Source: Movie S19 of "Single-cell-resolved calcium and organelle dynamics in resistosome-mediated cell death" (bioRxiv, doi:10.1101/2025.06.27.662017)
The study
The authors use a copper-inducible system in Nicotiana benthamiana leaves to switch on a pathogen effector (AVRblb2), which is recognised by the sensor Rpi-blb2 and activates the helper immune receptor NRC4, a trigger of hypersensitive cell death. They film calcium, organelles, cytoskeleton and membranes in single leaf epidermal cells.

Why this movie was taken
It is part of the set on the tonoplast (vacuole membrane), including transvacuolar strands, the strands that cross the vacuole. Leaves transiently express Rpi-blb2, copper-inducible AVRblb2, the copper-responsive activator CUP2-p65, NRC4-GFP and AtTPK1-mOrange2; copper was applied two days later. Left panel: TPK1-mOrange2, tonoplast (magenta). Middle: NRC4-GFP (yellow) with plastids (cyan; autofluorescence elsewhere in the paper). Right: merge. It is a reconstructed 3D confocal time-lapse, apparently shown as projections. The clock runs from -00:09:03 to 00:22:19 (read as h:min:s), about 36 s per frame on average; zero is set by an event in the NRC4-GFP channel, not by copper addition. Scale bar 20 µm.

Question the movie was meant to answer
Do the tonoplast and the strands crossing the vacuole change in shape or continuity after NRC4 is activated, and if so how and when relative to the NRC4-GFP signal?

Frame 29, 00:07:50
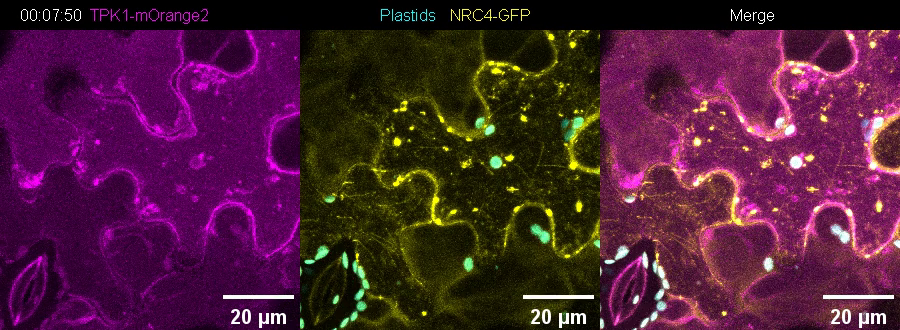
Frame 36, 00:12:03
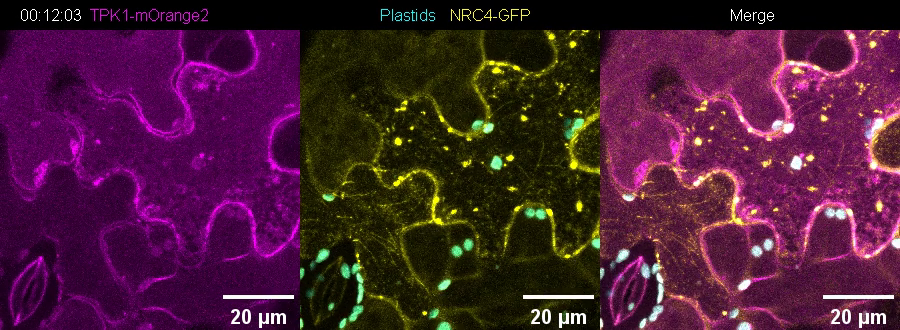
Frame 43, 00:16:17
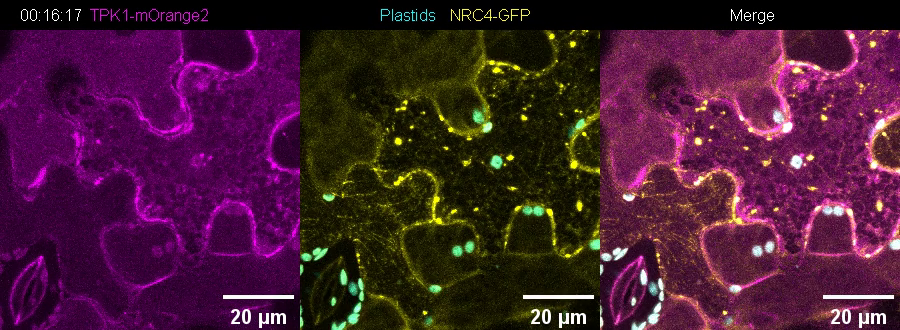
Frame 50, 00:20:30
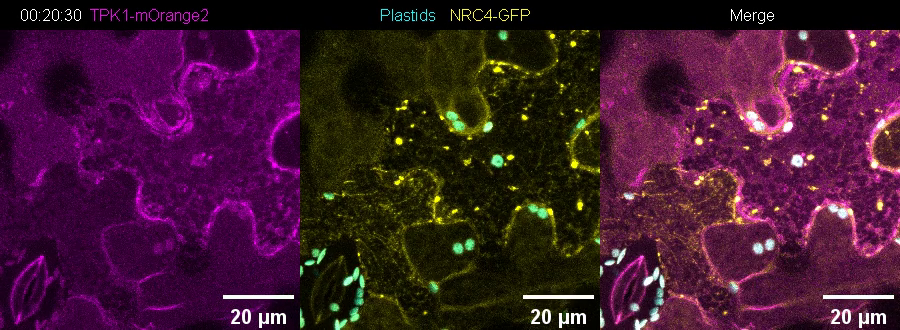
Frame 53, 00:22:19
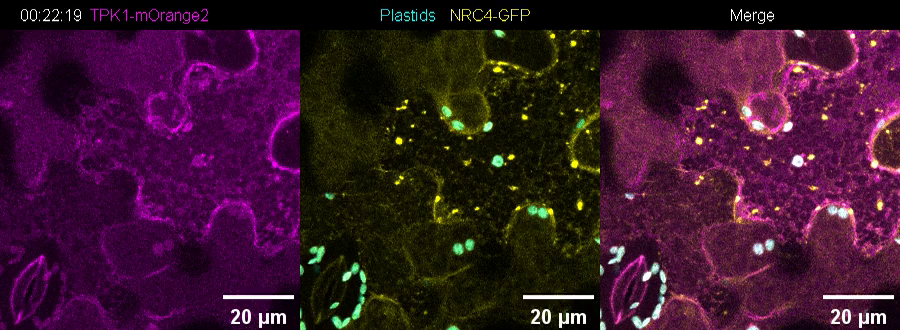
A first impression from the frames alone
A neighbouring cell forms a static NRC4-GFP filament mesh instead of large clusters. Frames: NRC4-GFP in this cell is diffuse until about 00:05:25, then shows many thin lines and small specks by 00:06:38. The lines have no matching TPK1, hold position for more than ten minutes, become more spotted by 00:20:30 and mostly fade by 00:21:42. The central cell goes mainly to bright compact clusters. Inference: activated or primed NRC4 may line cortical microtubules, ER or plasma-membrane domains, or form a filamentous assembly. Cluster or filament outcome may depend on NRC4 or effector dose. The immobility is unusual for dynamic microtubules or streaming ER, so the support could itself be frozen.

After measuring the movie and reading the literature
Activated immune receptor freezes into fine threads
In one leaf cell, about five minutes after its neighbour, the diffuse immune receptor NRC4 turned into fixed fine threads and specks, a behaviour the source paper already describes; the neighbour made a few such threads too, with more large bright clusters.

What fails first. The first reader set a filament-making neighbour against a cluster-making central cell. Both of the 2 activated cells scored make filaments: the central one has a few faint long ones, seen from frames 20-23. The cause cannot be tested in this movie, which has no cytoskeleton or ER marker.

What holds. In 1 cell beside the stoma, diffuse NRC4-GFP turns into thin lines and specks from about 00:04:13. Line contrast goes from 1.1 to 2.0 by 00:06:38 and is 2.1 in later, independent frames; the tonoplast marker shows 1.00-1.06 on the same pixels. The pattern holds still: r=0.79 between successive windows and 0.71 later after one pixel of drift correction; by the last frames the unshifted match is no better than chance shifts. A non-activated cell stays flat. The interior signal then drops by about a quarter in three frames, which I infer is collapse.

The proportions do differ. After onset the neighbour has 134 um of filament per 1000 um2 against 31 in the central cell, and the excess holds at four thresholds, although an earlier detector was threshold-dependent. The central cell has 10 large clusters, the neighbour 2. Diffuse NRC4 before onset was similar, so NRC4 dose gets no support; effector dose is unmeasured. With one cell each, and no z-stacks, optical section could explain this.

Other movies. Straight filaments are clear in 3 of 4 wild-type movies, S3, S13 and S18. S12 forms mainly puncta and mesh despite dense microtubules. The one NRC4-3A movie has puncta and almost no detectable filament. The microtubule link is clear in S13 (r from 0.13 to 0.40) and weak in S12 (0.21 after onset, but 0.23-0.25 before it); values of 0.28 at the start of S13 mean bleed-through is not excluded. I put former microtubule tracks at 0.5.

The paper. It reports abrupt puncta and filament-like structures that stay immobile until collapse, and filaments where microtubules had been (Figs 2B, S3A, S9C-D). Actin and microtubules come apart at about this moment, so stillness is expected. It gave no comparison of neighbouring cells in what I read. The nearest other paper opened shows NRC2 puncta.

The finding is a correct sighting of a published behaviour with an overstated contrast. What is left is a two-cell difference in proportion.

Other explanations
1. Always present, came into focus: against, contrast 1.1 rising within a few frames, with the non-activated cell unchanged. 0.03. Raw stacks not available, so not fully tested.
2. Tonoplast or ER lining: TPK1 1.00-1.06 is against tonoplast; paper's ER breaks into vesicle-like bodies at puncta onset. No ER marker here. 0.07.
3. Residual actin: paper shows LifeAct dispersing while an NRC4 filament persists. Untested here. 0.08.
4. NRC4 self-assembly or plasma-membrane domain independent of microtubules: not excluded; S12 with microtubules but mainly puncta/mesh weakly favours it. 0.25. The remaining 0.07 is unknown.
5. Dose-dependent filament/cluster switch (a separate question, about proportions): equal diffuse NRC4 before onset is against NRC4 dose; effector dose untested. 0.1.
6. Different optical section or cell height between the two cells changing what is seen (top cortex vs deeper): for the proportions only, not excluded without z-stacks. 0.3.

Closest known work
Nearest: the source preprint 10.1101/2025.06.27.662017 (opened; no PMC id). Same protein, system, filaments, immobility and microtubule link. Left as new: only a different filament/cluster proportion in two adjacent cells.
PMC9975940 (opened, passages): activated NRC2-EEE-GFP forms plasma-membrane puncta; different helper, no NRC filaments in passages found.
PMC11467418 (opened, passages): PML5 at Golgi and vacuolar membranes; different receptor, no filaments found.
PMC10410763 (abstract opening only): membrane association of helper receptors.
Five searches gave no other report of NRC4 filaments; they match titles and abstracts only.

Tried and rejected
First segmentation masked out the clusters themselves and read zero where they are plain; redone. Unnormalised filament length depended on threshold; replaced by a normalised sweep. S13 correlation including the cell outline was already 0.55 before activation; redone in the interior. TPK1/NRC4 ridge r of 0.52 looked like a tonoplast match; its box held the cell edge, and the interior mask gave 1.00-1.06. In S12 the filament detector is unreliable: it scored 96-105 in the microtubule channel after the microtubules had gone, and only 26-75 while they were dense, so its NRC4 values there (13-77 at T=10) are not used as filament counts. In S18 the left cell rose to 111 at T=10 in f28-30 from 21 in f13-16, and the lower cell to 91 in f17-20 from 24, but the upper cell went 47, 68, 77, 21 and is not a clear case. The S12 tests are one cell.

